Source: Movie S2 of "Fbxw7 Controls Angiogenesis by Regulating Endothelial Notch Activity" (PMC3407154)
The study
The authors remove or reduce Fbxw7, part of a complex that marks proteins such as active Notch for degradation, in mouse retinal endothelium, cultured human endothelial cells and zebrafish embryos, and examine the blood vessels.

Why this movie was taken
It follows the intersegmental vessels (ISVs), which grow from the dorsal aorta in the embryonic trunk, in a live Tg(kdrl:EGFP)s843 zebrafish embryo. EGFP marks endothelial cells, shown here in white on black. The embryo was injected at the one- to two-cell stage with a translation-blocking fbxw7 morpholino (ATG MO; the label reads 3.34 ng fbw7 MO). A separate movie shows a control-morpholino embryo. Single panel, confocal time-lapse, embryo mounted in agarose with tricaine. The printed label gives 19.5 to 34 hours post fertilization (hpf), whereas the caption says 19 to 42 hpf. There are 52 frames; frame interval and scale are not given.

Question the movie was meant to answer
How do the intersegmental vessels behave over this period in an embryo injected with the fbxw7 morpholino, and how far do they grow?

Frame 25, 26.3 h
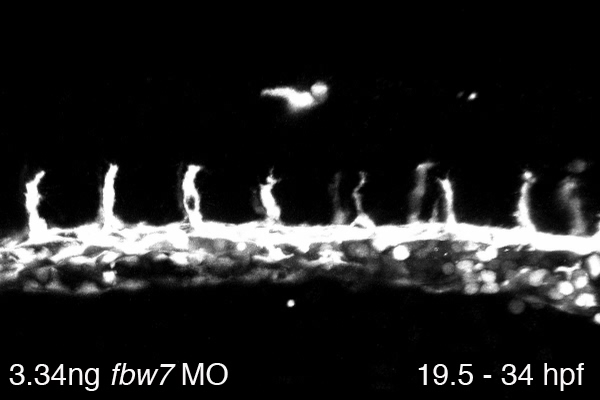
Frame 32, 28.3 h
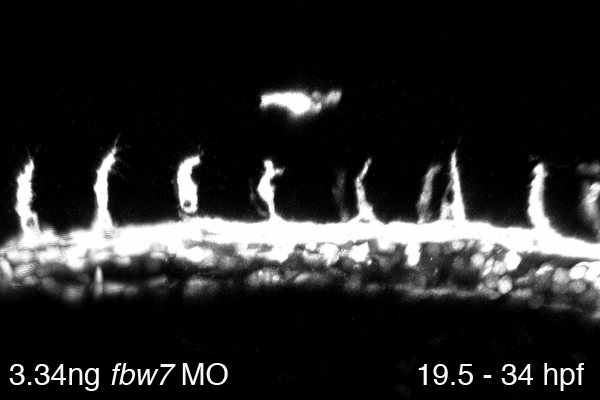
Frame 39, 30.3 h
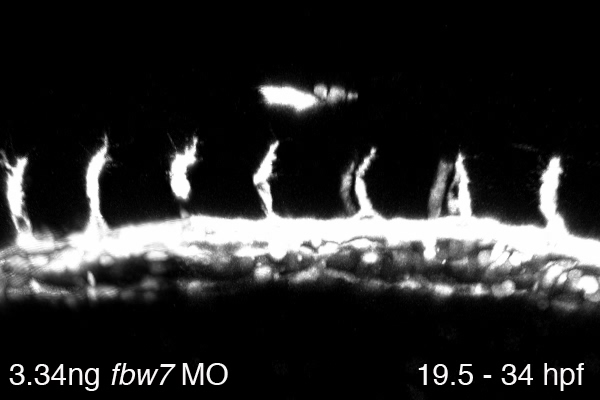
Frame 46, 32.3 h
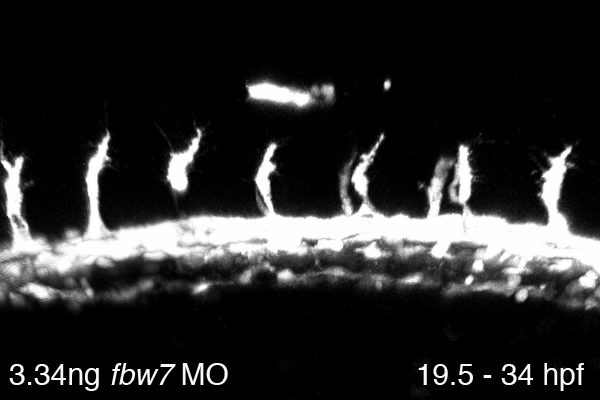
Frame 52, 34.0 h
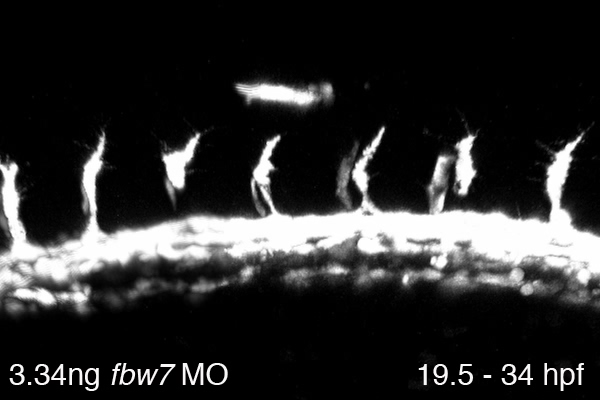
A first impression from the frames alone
A hole in the lower stalk precedes neck thinning and detachment. The two ISVs that lose their visible aortic link both first carried a dark gap low in the stalk. The third has one from about 26 h that moves to its base. The close-pair sprout has a gap between its two feet from about 26-27 h. A narrow neck and loss of the link follow. The fourth ISV shows a small gap at its base around 28.6-29.2 h and a split base later, but is still attached at 34 h. Inference: stalks may fail in a fixed order, with cells parting or an isolated lumen pocket forming, then one thin remaining contact, then rupture. That would point to junctions or stalk-cell rearrangement as well as slow tip migration. Only three cases, and projections can create false gaps.

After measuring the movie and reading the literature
Holes in vessel stalks do not predict detachment
In this fish embryo two of the four growing vessels with a clear gap in the stalk later lose their visible link to the aorta, but the other two stay attached, as does one gapped vessel in the control embryo, and both breaks lie below the gap.

Stalled intersegmental vessels in this fbxw7 morphant are held to the aorta by slender stalks. The first reader proposed a fixed order of failure: hole, neck, rupture. As a predictor the hole fails: of four near-side stalks with a clear gap, two lose the aortic link and two keep it. The tests that would settle mechanism, junction and nuclear reporters in several embryos, cannot be run here.

The two failures are seen. In the third vessel a round hole lies inside one bright stalk from 25.8 to 29.7 h and shifts to its lower edge. The broad foot lifts, and the weakest point of the link drops, with one rebound, from 254 to 15 grey levels between frames 30 and 40. A very faint strand persists for a while. In the sharp sprout of the close pair, two strands enclose a gap from about 27 h; one foot lifts, the other necks, and the link falls from 253 to 17 between frames 42 and 51. From frame 28 on, attached near-side stalks keep links of at least 143, so this is not general focus loss.

The first vessel has a basal hole in 22 of 22 frames from 27.7 to 33.7 h, and the fifth has a gap between two feet for most of the movie; both hold. The fourth vessel's early gap is only mottling. Another stalk necks without a hole and holds. One of six near-side control stalks has a basal gap and holds while in view. Both breaks lie below the gap. With so few stalks, two of two losers being gapped has a 29% chance.

Some evidence goes the other way: no gapless near-side stalk detached, and gaps look more frequent in the morphant (4 of 7 against 1 of 6). A loose association is therefore open.

My reading, partly inferred, is that gaps are lumen pockets or spaces between stalk strands, and that detachment is a separate release at the aortic foot. The paper reports stalling and fewer cells per vessel; I found no mention of holes or detachment. Its enlarged Figure 5 shows gaps in attached morphant stalks and no clear detachment among about 17 vessels, which suggests the movie's two losses are not typical. Similar events are published: thin links and full detachment of primary vessels in ccbe1 morphants, more with less Dll4, and release of one stalk cell in rasip1 mutants.

What is left is small: two stalks in one embryo, cause untested.

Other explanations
1. Fixed sequence hole, neck, rupture (first reader). For: order seen in 2 stalks. Against: ISV1, ISV5 and a control stalk have gaps and hold; ISV7 necks without a hole and holds; breaks are not at the hole. About 0.1.
2. Release of one of two stalk cells at the aorta, then failure of the remaining one, as for rasip1. For: in the close pair one foot lifts (frames 40-42) before the other breaks; in ISV3 the broad foot lifts and a thin strand remains; the paper counts about 2.3 cells per morphant ISV. Against: n=2, no cell or junction marker. About 0.4; compatible with the main explanation.
3. Projection of near and far vessels. Accounts for control detections at x about 145 and 405-415 and for the late ISV4 split. Against for ISV3: the hole lies inside one bright stalk and moves with it for 15 frames. The close-pair strands could still be two overlapping vessels. About 0.15 for the two main cases.
4. False detachment from focus or display range. Against: from frame 28 on, links of the attached near-side stalks stay at 143-254 while these fall to 15-39. For: dim far-side control vessels also look unattached at times; ISV3 keeps a very faint strand. About 0.15.
5. Morpholino or light toxicity as the cause of detachment: not testable with one embryo. No obvious debris at morphant break sites; debris lies beside one attached control stalk.

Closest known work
PMC6737902 (opened, passages), nearest for the detachment: in ccbe1 morphants 38.2% of primary ISVs show regression of the aortic link, with thin membrane connection, lumen collapse and reconnection, and full detachment in 36.6% of the regressing ISVs; dll4 morpholino raises this. Same: thin link then detachment of a primary ISV without venous sprout. Differs: later stage, and promoted by LOW Notch, whereas fbxw7 loss should raise Notch.
PMC8380458 (opened, passages), nearest for the mechanism: in wild type two stalk cells often keep contact with the aorta; in rasip1 mutants one detaches at the base and retracts; ccm1 and heg1 loss gives junction detachment. Differs: junction reporter, other genes, one cell rather than the whole vessel.
PMC2685470 (opened, passages): VE-cadherin morphant sprouts make contact and later detach from each other.
PMC10059686 (opened, passages): SUN1 loss gives sprout retraction and poor junctions.
PMC6119192 (not opened, abstract only): junction-based lamellipodia in endothelial rearrangement.
Left as new: only that this is seen in 2 stalks of one fbxw7 morphant, which I did not find in print.

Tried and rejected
Automatic hole filling over both movies also picks up spaces between near and far vessels (control x 145 and 405-415; morphant close-pair entries of 142-325 px) and misses shallow gaps near the aorta, so cases were checked by eye. The first link measure runs into the aorta for several stalks and is valid only where its minimum lies above it; replaced by a row-wise measure, whose early ISV5 values (90 and 120 at frames 24 and 26) reflect a thin dim sprout. Frame softening at 20 and saturation rising from 0.7 to 9.3%: saturation can fill small holes late, so the filling of the ISV3 hole is weaker evidence than its presence. No repeated frames. Nine literature searches gave no report of ISV detachment after fbxw7 loss.

